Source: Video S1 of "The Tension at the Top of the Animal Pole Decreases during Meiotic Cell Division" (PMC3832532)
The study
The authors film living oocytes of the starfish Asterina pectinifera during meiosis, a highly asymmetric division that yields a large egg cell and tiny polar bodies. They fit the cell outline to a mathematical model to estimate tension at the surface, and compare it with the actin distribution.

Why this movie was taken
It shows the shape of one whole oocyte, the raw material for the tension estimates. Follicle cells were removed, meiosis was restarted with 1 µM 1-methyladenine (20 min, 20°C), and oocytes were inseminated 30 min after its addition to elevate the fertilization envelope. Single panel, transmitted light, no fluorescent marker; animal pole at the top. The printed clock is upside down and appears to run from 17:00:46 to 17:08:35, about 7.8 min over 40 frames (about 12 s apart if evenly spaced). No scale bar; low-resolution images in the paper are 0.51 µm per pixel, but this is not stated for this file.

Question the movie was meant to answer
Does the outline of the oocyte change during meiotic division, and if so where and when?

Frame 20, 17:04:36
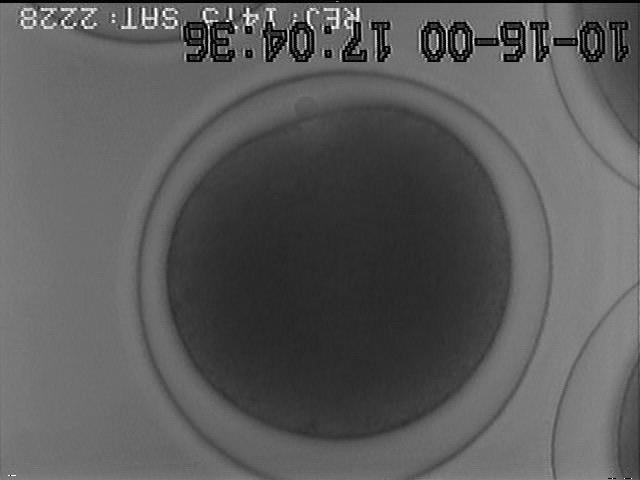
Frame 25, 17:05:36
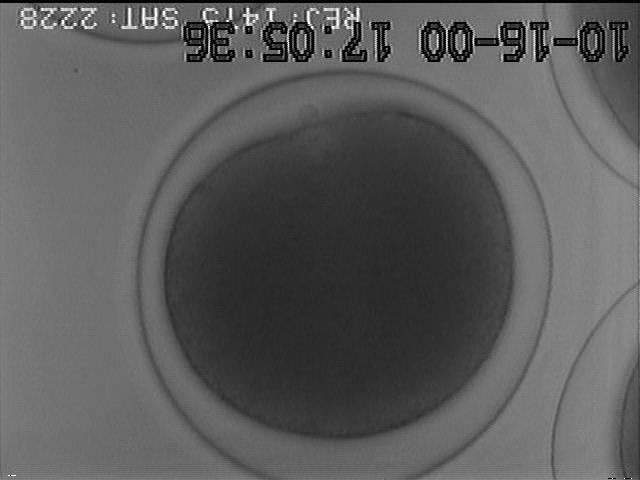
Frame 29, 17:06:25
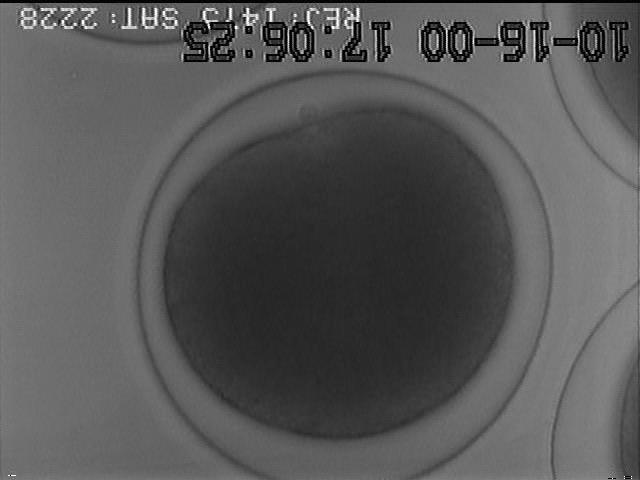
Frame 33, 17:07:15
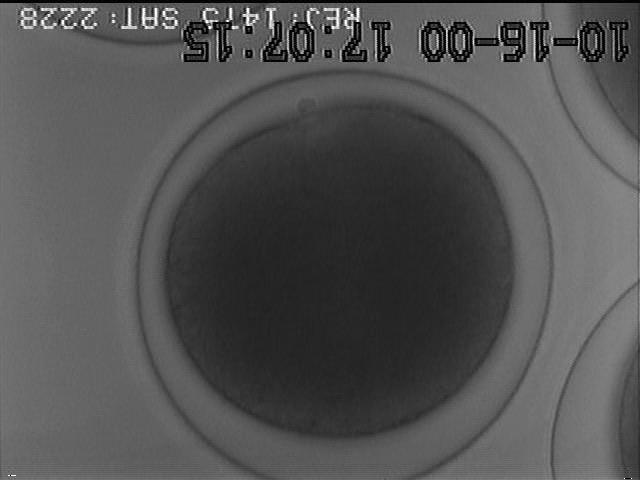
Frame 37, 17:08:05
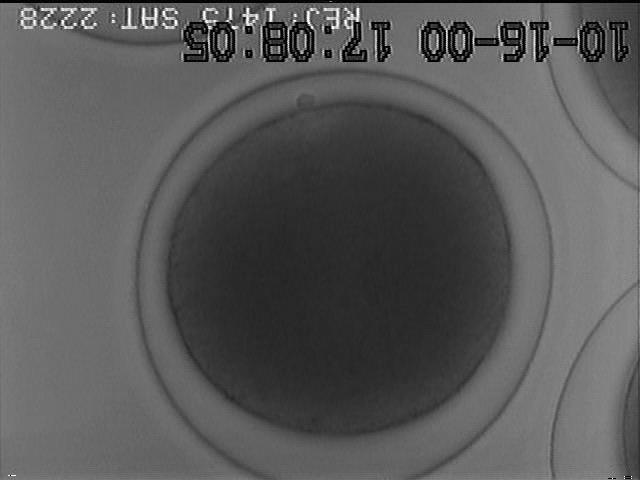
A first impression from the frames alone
The flattened flank recovers from its far end toward the polar body, and the old neck recovers last. Seen: the flank first becomes nearly straight (frames 17-20), turns faintly hollow near the polar body (frames 22-27), then becomes convex again away from it while the remaining dip shrinks to a step at the neck (frames 28-33), which is hard to find by frame 36. Inference: this spatial order fits contraction or relaxation that moves toward the animal pole, rather than tension fading everywhere at once. A stiffer old ring site that simply relaxes late would look similar. No labelled band is visible.

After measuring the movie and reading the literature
Dip beside polar body recovers slightly last
In the one starfish egg filmed, the flattened top rounds up almost as a single movement after the first polar body forms, with the surface beside the polar body lagging the rest by about 15 to 30 seconds.

As the first polar body is pinched off, the animal side of this starfish oocyte flattens and then rounds up again. The reader saw the left flank go straight, turn slightly hollow beside the polar body, and recover from its far end toward the old neck, and suspected something travelling toward the animal pole. There is one oocyte, one movie and no Rho or myosin reporter, so a moving contraction cannot be tested directly.

The dip is real. The outline moves inward about 23 pixels beside the polar body, lowest at frame 26, while the fertilization envelope moves only 2-3 pixels. Curvature there falls to about zero and returns. The flat zone shrinks toward the polar body and is gone by about frame 36.

Two parts of the description do not hold. The far shoulder, 50-75 pixels away, never lost its convexity and did not relax before the dip. The 'step' at frames 30-33 lies where a sharp left rim meets a blurred right rim behind the polar body, with both edges blurred, so it may be partly focus or tilt.

Does the order need more than a dip fading everywhere at once? One pattern explains 98-99% of the outline change, and, fitted to the dip itself, it copies most of the shrinking. That test is circular. When the amplitude is taken from the far flank or from the right side, the flat zone should be nearly gone by frame 32-33, yet it persists to about frame 35. The surface radius near the polar body lags the far flank by 0.25 min, reached in only 1 of 120 simultaneous simulations. Against this, the curvature lag of 0.45-0.50 min is reached in 8-17% of those simulations, and the gradient-peak outline shows no order. A short delay is therefore likely (about 0.7), but small: one or two frames.

The delay is not that of a steady 42 um/min front across the flank, which gives larger radius lags in all simulations (0.51 um per pixel assumed). Both sides of the trough recover before it. The tail of a wave and a ring region that simply relaxes late remain inseparable.

The source paper reports collapse at 4 min and recovery after 6 min (Figs 3 and 4), but averages both sides; none of its eight figures shows an order of rebound. Later work describes the flattening band from vegetal to animal pole and relaxation at the bottom driving the return flow. What is left is a slight local delay in one cell.

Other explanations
1) Cause of the delay = rear of the known vegetal-to-animal surface contraction wave. For: the wave reaches the animal pole with polar body formation, relaxation at the bottom is described, edges-first order on both sides, and the lowest radius moves from f20-21 at 145-150 deg to f26 at 108-130 deg. Against: simulated fronts of 42 um/min over 100 px give a radius lag of 0.57-0.60 min; the real 0.25 is at or below 0 of 120 runs. A 90 um/min front gives 0.42-0.45, and the real value is at or below about 7-8% of runs (0.51 um/px assumed). The shoulder does not recover first. About 0.4.

2) Cause of the delay = old contractile-ring region relaxing late in place. For: trough beside the polar body is last, on both sides; delay is smaller than a steady front gives. Against: stiffness and tension are not measured. About 0.3. Not separable from 1 here.

3) Strictly simultaneous fading, order only apparent. For: 98-99% one pattern, in-sample fit, curvature lags within simulated scatter. Against: out-of-sample prediction and radius lag. About 0.25.

4) Focus or tilt. Explains the f30-33 step well (about 0.5), but not a 23 px inward movement; the fertilization envelope moves only 2-3 px. About 0.05 for the dip.

5) Cell translation. Correction leaves 0.35 min in the 45% outline; not the main cause.

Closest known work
PMC5636809 (opened), nearest: curvature kymographs of starfish oocytes show flattening from the vegetal pole as a band at 42.4+/-7.9 um/min (n = 55), arriving at the animal pole with polar body formation; Rho-kinase-dependent feedback switches off the rear. Same: meiosis I flattening reaching the animal pole. Different: whole-cell scale with Rho and myosin markers; I found no timing of rebound beside the old neck in the passages read.

PMC6264906 (opened): band runs vegetal to animal, deformation persists for minutes, and the returning flow reflects relaxation at the bottom. Same: relaxation in that order. Different: whole-cell scale.

PMC3832532 (source, opened): collapse and recovery, no spatial order.

PMC9206115, PMC4905281, PMC8484676: seen only as search results, no comparison drawn.

Left as new: only a 0.25-0.5 min delay within about 20 um of the polar body, in one oocyte.

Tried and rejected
The 75% threshold outline cuts into the clear zone under the polar body early on. Curvature with 25-30 px windows is too noisy for timing. One fitting script gave no output, replaced in a check. My first reading, that near-simultaneous fading accounts for the order, rested on an in-sample fit and was weakened by the out-of-sample test. Rejected: recovery starting at the far shoulder; a steady 42 um/min front over the whole flank. Growth of the flat zone in f17-24 is outward from the polar body, which one fading and growing pattern would also give.

